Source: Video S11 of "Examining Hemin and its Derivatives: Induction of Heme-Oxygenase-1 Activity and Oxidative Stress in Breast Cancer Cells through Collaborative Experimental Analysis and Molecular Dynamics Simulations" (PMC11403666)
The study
The authors treat MDA-MB-231 triple-negative human breast cancer cells with hemin or one of two hemin conjugates (hemin-tyrosine, hemin-styrene) and test effects on migration, heme oxygenase-1, apoptosis markers, mitochondrial function and reactive oxygen species (ROS).

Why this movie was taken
It is one of a set comparing intracellular ROS across compounds and doses (2, 4 or 8 µM), with untreated dye-loaded and unlabelled controls. Here cells in a 96-well plate were loaded with 25 µM DCF-DA for 45 min, washed, then given 4 µM hemin in medium without serum or phenol red. Green is DCF fluorescence, the ROS indicator; the grey image underneath appears to be transmitted light (not stated). IncuCyte S3 live imaging, one image per hour; printed clock 0 h to 1 day. Field 0.75 x 0.75 mm; scale bar 400 µm.

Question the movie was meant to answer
Does the green ROS signal in the cells change over 24 h with 4 µM hemin, and if so, how and when?

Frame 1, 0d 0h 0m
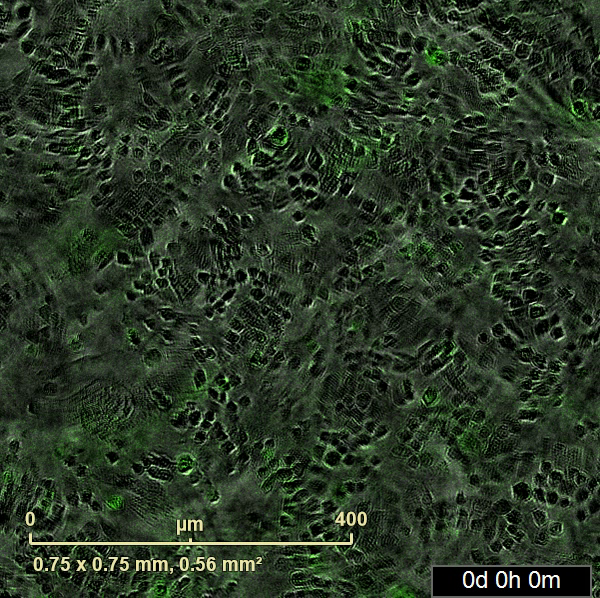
These MDA-MB-231 breast cancer cells carry a chemical record of their own oxidation. Intracellular esterases cleave DCF-DA and trap part of the product, DCFH, which becomes fluorescent DCF when oxidised. Because DCF is not reduced back, its signal reflects accumulated oxidation minus leakage and bleaching, rather than ROS at one instant. Leakage can be large: liver cell lines lost about half of their DCF fluorescence within 20 minutes [PMC8147027]. Mitochondria and NADPH oxidases normally supply superoxide and peroxide, while glutathione, catalase and peroxiredoxins hold them down.

Hemin can tip this balance either way. Its iron promotes peroxide chemistry, and it can also catalyse DCFH oxidation directly. In other work, heme inactivates the repressor BACH1 and induces heme oxygenase-1, which yields antioxidant biliverdin but also releases iron. Without serum, little albumin or hemopexin is present to bind the hemin, so more probably reaches the cells.

At the start the culture is crowded, but the cell layer is out of focus, so neither cell shape nor total DCF can be read reliably. DCF is faint over most of the layer and stronger in a scattered few cells, so baseline oxidation, or dye loading, probably already differs between cells. No hemin response can be read yet, and this blurred frame makes a poor baseline for later brightness.

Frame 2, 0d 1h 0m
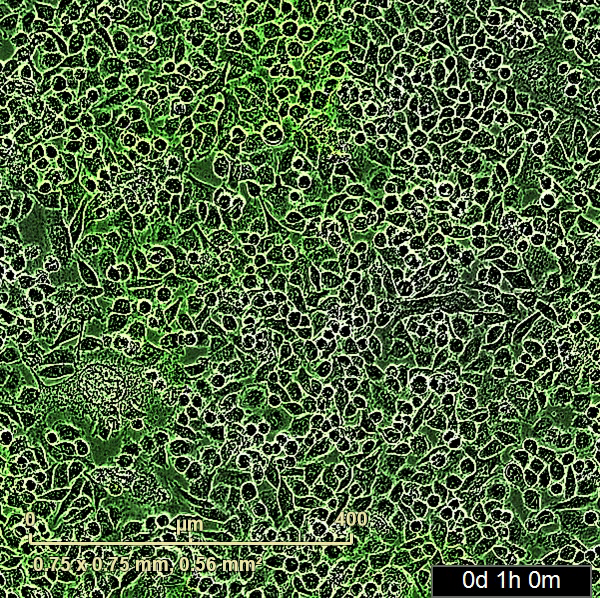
The cells come into focus, and the displayed DCF signal roughly doubles within the first hour, but this jump is not evidence of a hemin response. Two companion movies that, by file order, should be the untreated controls jump about fourfold over the same hour as they sharpen. Most of the apparent rise therefore probably comes from the blurred first image. Early oxidation by hemin iron and peroxide, or by hemin acting directly on the dye, could still be hidden inside it.

The 1 h image is the first usable baseline. A diffuse signal covers the culture, stronger toward the top centre and left and weaker on the right. It lies over cell-free gaps as well as over cells, so leaked dye or background contributes, and the brightness cannot be assigned to the cells alone.

The cells form a nearly confluent layer of polygonal and spindle-shaped cells with many rounded ones among them, without obvious widespread detachment.

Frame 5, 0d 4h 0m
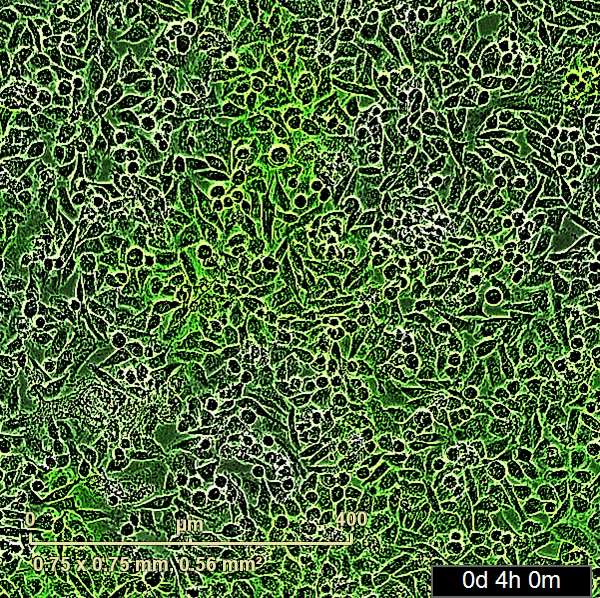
The DCF signal now climbs: averaged over the layer it rises each hour and is about 25% higher at 4 h than at 1 h. The two apparent untreated controls change by less than 10% over these hours, so hemin-driven oxidation of the dye is a reasonable explanation. Hemin might act through peroxide chemistry inside the cells or by oxidising DCFH directly, including any that has leaked out, and the signal cannot tell these apart.

The rise looks patchy, with a bright zone at the upper centre by 2 to 3 h that becomes more diffuse by 4 h. The dimmer areas around it are rounded, about 200 µm or more across, and cut abruptly through a continuous cell layer; similar ones appear in a control. Such edges probably come from local background subtraction, so the bright zone need not mark a group of more oxidised cells.

The cells also become more spindle-shaped, and the layer stays largely intact. They are probably still spreading and migrating, using actin-driven protrusions and integrin adhesions, so 4 µM hemin causes no obvious widespread detachment by 4 h.

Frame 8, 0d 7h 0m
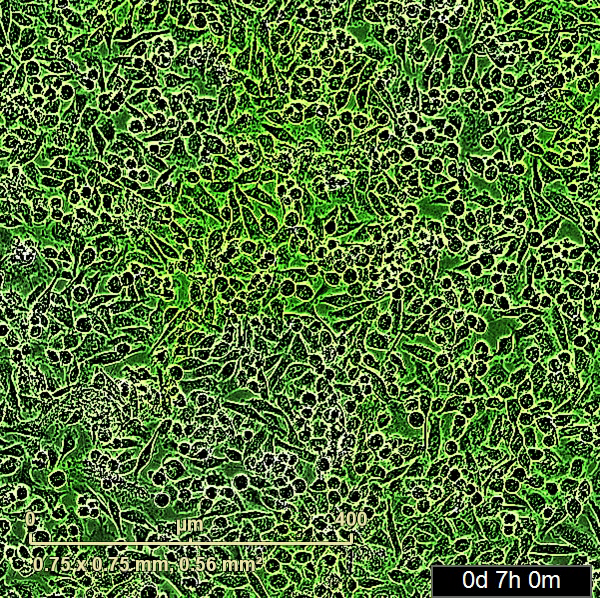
The DCF signal keeps climbing and spreads more evenly. It rises every hour from 4 to 7 h, and by 7 h it is nearly 60% above its 1 h level, with the largest hourly step between 6 and 7 h as the formerly dim right side and upper left brighten. The apparent untreated controls do not rise over this period, so continuing hemin-driven oxidation, by peroxide chemistry or directly on the dye, fits better than ordinary mitochondrial ROS. The cell-free gaps brighten along with the cells, so part of the DCF probably lies outside them, either leaked or oxidised there. In other work, heme oxygenase-1 is clearly raised after 8 h of hemin in colon cells [PMC7511955], so its iron and biliverdin could soon matter, but nothing here reports them.

The brightest zone stays near the upper centre although the cells beneath it rearrange. Its outline follows the rounded dim areas rather than particular cells, which weakens the case for a local group of stressed cells.

Rounded and spindle-shaped cells still mix in a crowded layer where small gaps open and close, probably through continued migration. There is no clear sign of mass death or detachment.

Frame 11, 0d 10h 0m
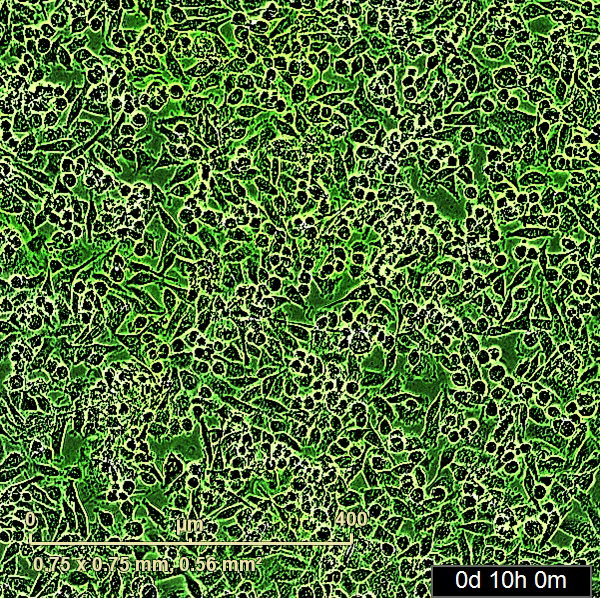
The climb in DCF slows to a plateau. The average dips by about 5% from 7 to 9 h and recovers by 10 h, staying 50 to 60% above its 1 h level. Net DCF gain has therefore nearly stopped: DCFH may be running out, loss of dye may now match its formation, or hemin may be consumed, aggregated or degraded. Induced heme oxygenase-1 could contribute to the last of these, but this signal cannot show it.

The signal also becomes almost uniform. A rounded dim area lies across the lower centre at 8 to 9 h and is gone at 10 h, and the upper-centre zone, bright at 9 h, blends into the rest. Changes this sharp probably reflect background correction more than oxidation switching on or off in those cells.

The cells keep remodelling the layer. A gap tens of micrometres wide, left of the upper centre, is open at 9 h and largely occupied by spindle-shaped cells at 10 h, so motility persists in hemin. Gaps look somewhat larger elsewhere, beside packed groups of rounded cells. Migration, cell retraction or early loss of adhesion could explain this; no mass detachment is evident.

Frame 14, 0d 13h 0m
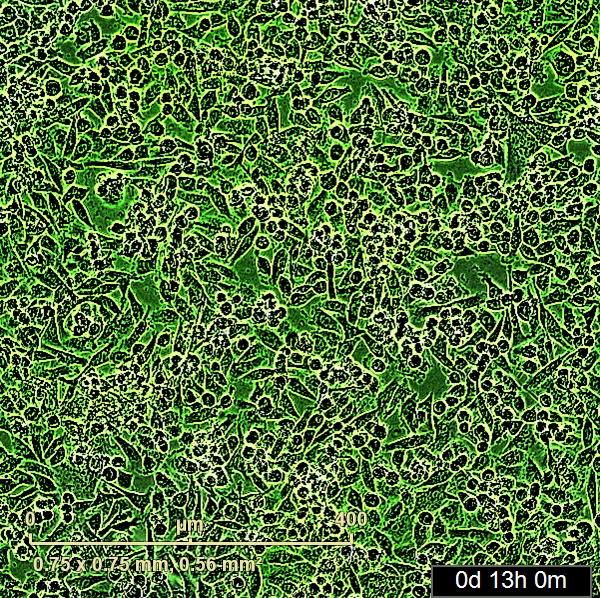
The DCF signal holds a plateau between 10 and 13 h, near 59 to 65% above its 1 h level. A steady level means formation of new DCF is balanced by its loss, or that both have become small; it does not mean the cells have recovered. The signal peaks modestly near the upper centre at 11 h, extends toward the lower left at 12 h, and by 13 h is fairly even, bright between cells as well as over them. DCF forms irreversibly, so a zone that comes and goes over rearranging cells fits leaked dye, out-of-focus light or background correction better than repeated oxidative bursts.

The cells continue to reshape the layer. On the right, an oblique gap becomes compact by 11 h and smaller by 13 h as neighbours move in, while a second gap below it opens by 11 h and persists, with slender cells at its edge. Because gaps open and close rather than all widening, migration and local retraction explain them better than the early adhesion loss I raised at 10 h. Rounded cells remain common, but nothing here identifies them as dividing, loosely attached or dying.

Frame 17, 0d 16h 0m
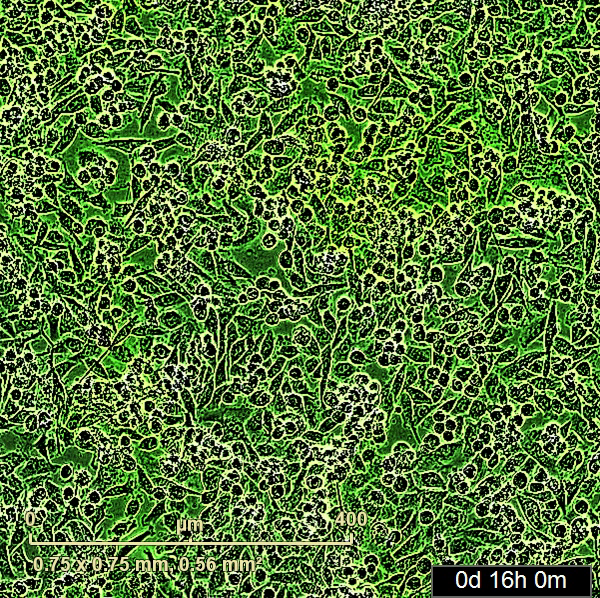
The DCF signal stays on its raised plateau through 16 h, varying by only a few per cent between hours. It regains a diffuse patch right of the upper centre, clearest at 16 h, spanning rounded cells, spread cells and the spaces between them. Since the average over the layer does not change, dye moving about, out-of-focus light or background correction is likelier than a new oxidative burst. Continuing hemin-driven oxidation could be hidden by dye loss.

The cells keep filling space: on the right, neighbours close the upper gap by 14 h, and the lower one shrinks at 14 h and is mostly occupied by 16 h, so the gap I called persistent was only slower to close. Elsewhere, gaps around a rounded cluster at the upper left and near the centre remain open. Rounded cells also gather into a compact group on the right by 14 h that lasts to 16 h. Crowding, cell–cell adhesion or weaker attachment to the plate could produce this; without a death marker, it is not evidence of hemin toxicity.

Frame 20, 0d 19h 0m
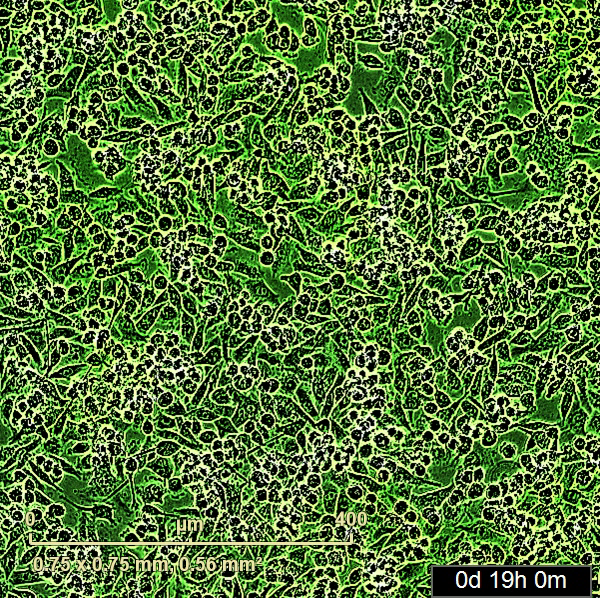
The DCF signal remains on the same raised plateau. The diffuse patch right of the upper centre mostly fades by 17 h, while the lower left keeps a weaker one. By 18 to 19 h most of the layer is fairly even, apart from a small brighter area at the upper right edge. These are changes in distribution around a nearly constant average, so there is no sign of a late oxidative burst, and none of the earlier gain has been lost. Dye loss could still mask slow hemin-driven oxidation.

The cells remain motile. On the right, a tall gap opens by 17 h, shrinks at 18 h and is largely filled by 19 h, and spindle-shaped cells enter the central gap by 18 h. Meanwhile gaps widen near the top centre, and a slender process spans a new opening on the right at 19 h. The compact rounded group on the right persists, and the upper-left cluster still borders open space, so local cohesion or contraction probably helps expose substrate. Widespread detachment is still not evident.

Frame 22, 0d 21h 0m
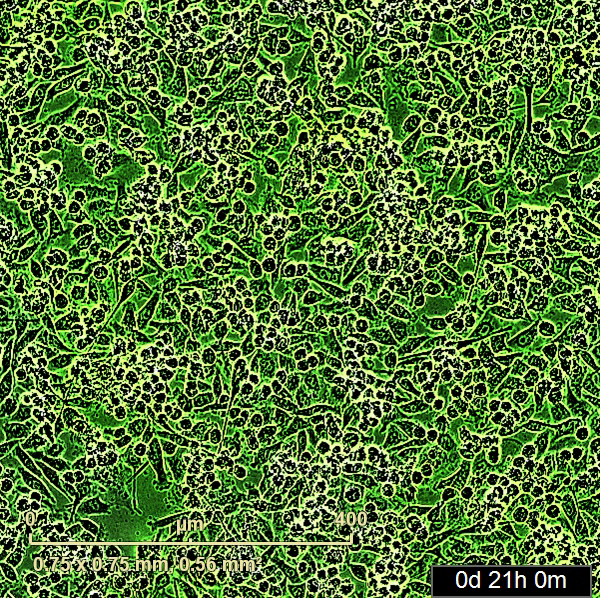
The DCF signal stays at its plateau and even reaches the top of its range. A broad patch is visible around the upper centre at 20 h, spanning many cells and the spaces between them, but by 21 h the signal is spread almost evenly and its average is slightly higher than at any earlier hour. The difference from 20 h is about 5%, no larger than the earlier hourly changes, so it is not a clear late response to hemin. Evenness over cells and spaces alike suggests that dye outside the cells contributes.

The cells also keep trading space. Neighbours fill most of the central gap and the process-spanned opening on the right by 20 h. The gap below that opening nearly closes at 20 h, but a smaller one is open there at 21 h. At the lower left, smaller spaces give way to a gap nearly 100 µm long, edged by slender cells, while the rounded group on the right looks more compact. Motility probably continues alongside local contraction or clustering; weakening adhesion is possible there, but widespread detachment is not evident.

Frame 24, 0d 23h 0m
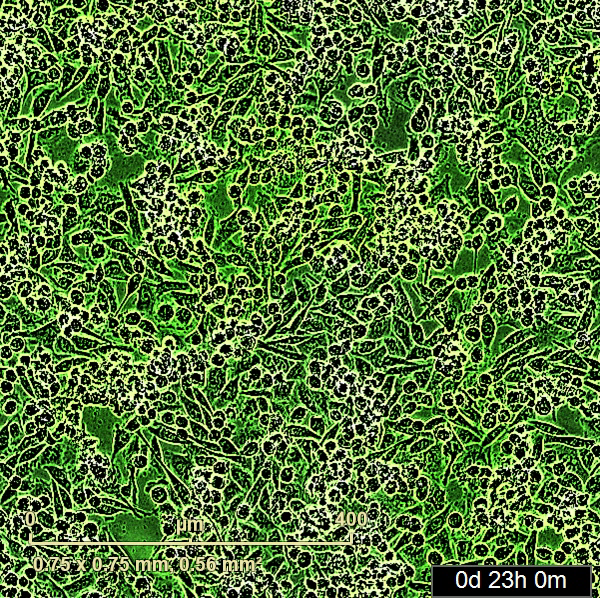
The DCF signal stays at its plateau, about 60% above the 1 h level, with no further build-up. A diffuse patch lies over the upper centre at 22 h and a weaker patch remains at 23 h, covering rounded clusters, spread cells and bare spaces alike. The average falls only about 5 to 7% from 21 h, within the earlier swings, so dye distribution, out-of-focus light or background correction remains likelier than renewed hemin-driven oxidation.

The cells now gather into clumps as others keep migrating. Beside the elongated rounded cluster left of centre, a gap opens by 22 h and persists, while the opening right of the upper centre widens by 23 h. Next to it, a strand of rounded cells becomes a broad, compact group. Tension between attached neighbours could pull cells together and expose substrate; weakening adhesion could do the same. Spread cells subdivide the large lower-left gap, so motility persists. The compact group farther right loosens into a band by 23 h, so clustering is at least partly reversible and not by itself evidence of death.

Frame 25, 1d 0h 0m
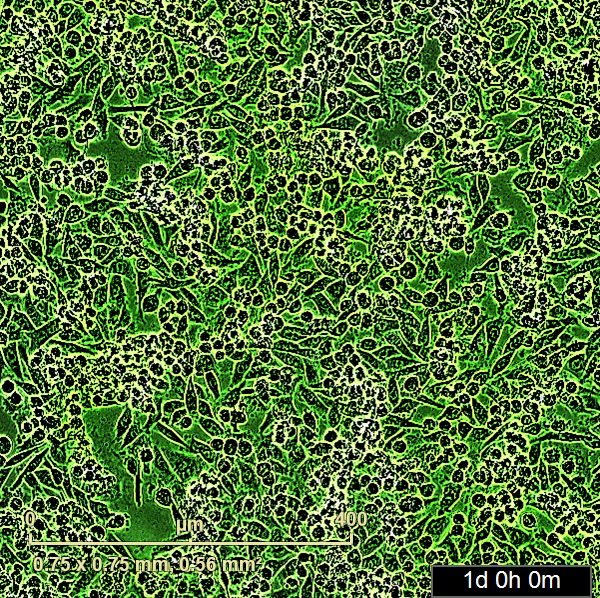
The cells end the day with DCF still on its raised plateau. At 24 h the signal is about 70% above the 1 h level, nearly all of it gained by 11 h. The apparent untreated controls end within a few per cent of their 1 h brightness, so a sustained oxidation of the dye under 4 µM hemin is the best reading. It does not show where that oxidation happens: bare spaces have brightened about as much as cells, and hemin can oxidise leaked DCFH directly. The flat second half shows that net accumulation has stopped, not that antioxidant defences have restored the cells.

The cells are still motile. Rounded cells and a spindle-shaped one fill most of the gap beside the elongated cluster left of centre, so that gap did not persist. Spread cells now lie where the cluster's lower part was packed, which suggests that some cells flattened or moved in, and supports reversible clustering. Spread cells also narrow the opening right of the upper centre. Meanwhile the upper-left gap widens, a new one opens on the right, and the lower-left spaces rejoin, probably through migration and local contraction. Weaker adhesion remains possible, but widespread detachment is not evident.

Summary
MDA-MB-231 cells partly trap DCFH, and its oxidation leaves fluorescent DCF. The signal therefore reflects accumulated oxidation minus leakage and bleaching. Hemin iron can promote oxidation or oxidise the dye directly, while heme oxygenase-1 and glutathione may oppose it; the movie reports neither defence.

The 0 h image is out of focus, so 1 h is the first usable baseline. From there the average DCF signal climbs by about 25% at 4 h and nearly 60% at 7 h, reaches about 65% by 11 h, then stays within a few per cent of that level to 24 h. It is patchy at 2–6 h and almost even from 10 h, over cells and bare spaces alike.

Meanwhile, cells remain motile. At 7 h rounded and spindle-shaped cells form a crowded layer with small gaps. By 13 h gaps are more obvious, and by 21–24 h rounded cells form larger clumps beside wider spaces. Neighbours close many gaps within hours, and some clumps loosen, so reorganisation is partly reversible. Widespread detachment is not evident.

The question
Yes: DCF rises from 1 to about 11 h and then holds a plateau, as the frames at 1, 4, 7, 11 and 24 h show. The jump between 0 and 1 h does not count, because two companion movies that by file order are the untreated controls jump as well when they come into focus. Those two then stay nearly flat to 24 h, whereas the movies that should be 2 and 8 µM hemin also rise, so the increase is probably due to hemin. This compares one field per condition in composite images whose display scaling is not stated.

The rise need not be intracellular ROS. Bare spaces brighten about as much as cells, so leaked DCF or dye oxidised by hemin outside the cells could account for much of it. The two apparent controls are almost equally bright; if one is unlabelled, much of the starting level is background. The plateau shows that net DCF gain has stopped, not that ROS production has. Raw fluorescence per cell and cell-free dye-plus-hemin wells are needed.

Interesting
First, the rise stops at about 11 h although hemin was not removed. DCFH may be exhausted, or leakage may balance formation; liver cell lines lose about half of their DCF fluorescence within 20 minutes [PMC8147027]. Alternatively, heme oxygenase-1 may have degraded the hemin: in colon cells it is raised after 8 h, and blocking it increases hemin-driven ROS [PMC7511955]. I am confident of the plateau, not its cause. Reloading dye at 12 h, with and without a heme oxygenase inhibitor, would separate these.

Second, gaps open and refill within hours while rounded cells become more clumped, clearest at 21–24 h. I am confident of the turnover and fairly sure of the clumping, but the clumping is modest, and untreated cells also form rounded groups, so hemin need not cause it. Crowding, serum withdrawal or contractility could contribute, and division could also fill space. Sparse nuclear labels with faster imaging, restored serum and ROCK inhibition would help.

Third, the bright upper-centre zone at 2–9 h lies between rounded, sharp-edged dim areas about 200 µm or more across, seen in a control too. Local background subtraction probably draws these, with moderate confidence; shared peroxide or leaked dye could still add to the zone. Unprocessed images, confocal stacks and a ratiometric peroxide sensor such as HyPer7, with a pH control, would distinguish these explanations.

